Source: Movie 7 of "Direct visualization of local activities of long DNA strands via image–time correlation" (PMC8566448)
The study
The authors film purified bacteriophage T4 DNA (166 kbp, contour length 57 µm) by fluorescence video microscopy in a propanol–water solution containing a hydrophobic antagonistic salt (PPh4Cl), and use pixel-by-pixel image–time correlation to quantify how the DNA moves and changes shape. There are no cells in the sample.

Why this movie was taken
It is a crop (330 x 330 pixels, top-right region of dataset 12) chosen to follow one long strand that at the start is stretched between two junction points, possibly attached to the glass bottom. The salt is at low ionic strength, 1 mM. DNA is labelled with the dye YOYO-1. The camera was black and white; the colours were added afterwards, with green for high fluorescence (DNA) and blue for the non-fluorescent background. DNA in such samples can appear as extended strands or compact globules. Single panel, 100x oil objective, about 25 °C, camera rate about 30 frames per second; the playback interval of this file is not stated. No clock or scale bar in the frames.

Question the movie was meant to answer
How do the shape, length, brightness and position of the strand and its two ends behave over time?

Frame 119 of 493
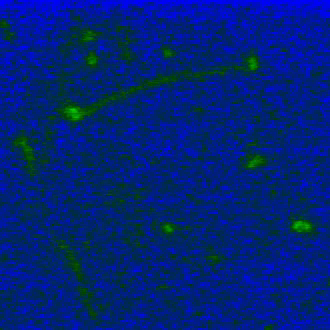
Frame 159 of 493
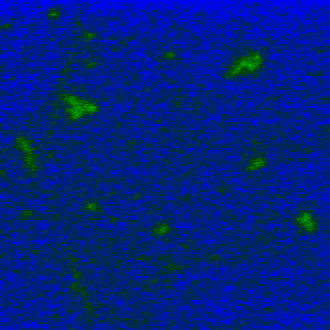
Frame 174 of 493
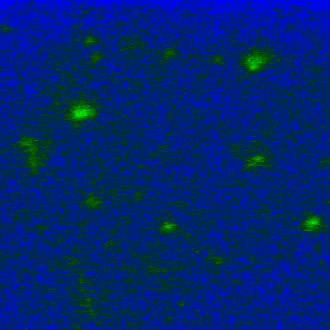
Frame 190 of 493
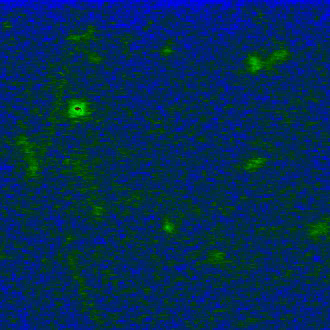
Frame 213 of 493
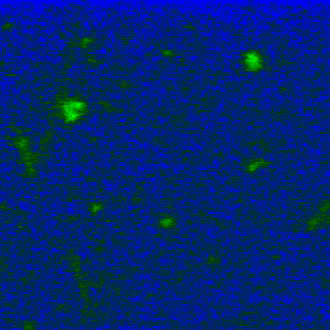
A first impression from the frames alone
Main strand parts mid-span and both halves recoil to their own holds. Seen: the strand is continuous at 149, gapped at 150, and two clusters by 159; the gap never closes again. Established: a freed stretched chain recoils to regain coiling entropy. Inference: both ends were held and the gently bowed strand carried tension. The movie contains a two-sided free-recoil experiment that the background does not mention. The cause (dye-driven break or separation of two joined molecules) is open.

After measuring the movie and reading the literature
Stretched DNA strand snaps and both halves recoil
One dye-stained DNA strand held at two points parts near its middle and each half shrinks back to its own attachment, an event the paper already pictures and whose cause, probably light damage, was not tested.

What cannot be tested comes first. Nothing in this data varies light, dye or scavenger, so the cause of the break is inferred. The paper also already describes the event.

The movie follows one stained T4 DNA strand held at two spots 186 pixels apart, about 29 um. It is whole at frame 149, gapped at 150 and reduced to two clusters by 158-159, and a kymograph shows a clean opening arch. Because the strand is faint, gaps over 15 pixels appear in 25 of 149 earlier frames, so one gapped frame proves nothing. This gap widens from 31 to 84 pixels in five frames and never closes. The median of frames 181-493 shows no residual link, and both holds stay put.

The halves shorten with fitted times near 0.5 and 0.6 s, at an inferred 15 frames per second. These values are rough: the linear fit places the break at frame 147.6, before it is visible, so the first retraction was faster. The break lies close to the middle. Flow is unlikely, since five bystander spots moved in no common direction, although one took an unusually large step at that moment. Signal could not be used as DNA mass.

Parting or release with recoil appears in 4 of 5 other movies, from 3 of 4 other recordings. It is two-sided in two of them, Movie 2 and Movie 8, and one-sided in Movies 9 and 1. Movie 10 showed none in coarse sampling. These counts are by eye; my gap measure failed in Movie 2.

A light-induced double-strand break is the likeliest cause, about 70%. The sample had YOYO-1 under a 365 nm lamp, and word searches found no scavenger. Single T4 molecules are known to break under light with YOYO-1 as photosensitiser, and mercaptoethanol is added elsewhere to suppress photonicking. Two joined molecules letting go remains possible at about 22%, and the near-midpoint position suits it.

The first reader found no mention of the event in the background. The paper names it, a strand 'separating to two shorter strands', and the last row of Fig. 13 shows gap and clusters. Fig. 12, for the same region, plots only correlation curves. Figs. 6 and 16 present disconnections in Movies 2 and 9. What I did not find there is a recoil time, a position or a cause, and I add only one event's numbers. The result is real, reported and probably ordinary.

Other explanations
(1) Two joined molecules letting go: fits the near-midpoint position (97-100 of 186 px) and the junction-rich samples; no bright joint is visible there in frames 144-149, which does not exclude an end-to-end join. About 22%. (2) Middle only left focus: against it, sharp tips travel to the holds, both clusters gain signal, and no link returns in over 300 frames. Under 2%. (3) Flow or jolt pulling it apart: five bystander spots shifted in no common direction across the break (x: +2.0, -2.2, +3.6, -3.3, +1.0 px). One (305,222) did step 5.9 px at 149-150, above its own 95% level of 4.6, and another 4.5 px, just below its 4.7; both belong to spots that move throughout. About 5%. (4) Splice or display artefact: no repeated frames, smooth retraction over about 10 frames. Under 1%.

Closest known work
Nearest: PMC8566448 (source; opened in long passages) - the same event, pictured and named state D; left over are only the tip kinetics and position of one event. PMC5561226 (opened at passages) - real-time breakage of single T4 DNA with YOYO-1 as photosensitiser, two-step nick model; same DNA and dye, but molecules in solution, 2-mercaptoethanol, 450-490 nm light; two-ended tethering and recoil not seen in the passages read. PMC3799460 (opened at passages) - mercaptoethanol added to suppress photonicking of YOYO-stained DNA in nanochannels. PMC6868158 (abstract only) - intercalating dyes often cause photo-induced breakage. Recoil of a released stretched chain is general knowledge, not checked in an opened paper.

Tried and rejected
Single-frame gap threshold as break detector: fires on 25 of 149 pre-break frames. Gap measure in Movie 2: failed with a straight strip and along the curved path, so that repeat rests on the images in a check. Integrated signal as DNA mass: display is nonlinear. 'No bystander shift', said by eye in my first draft: measured in a check and narrowed to no common direction. A faint object near the gap at frames 155-165 lies below the old path, probably a drifting molecule, not tracked. Right cluster near 284-292 seems to lose a faint piece; not pursued. Cannot be run: light dose, dye loading, scavenger, raw camera data.

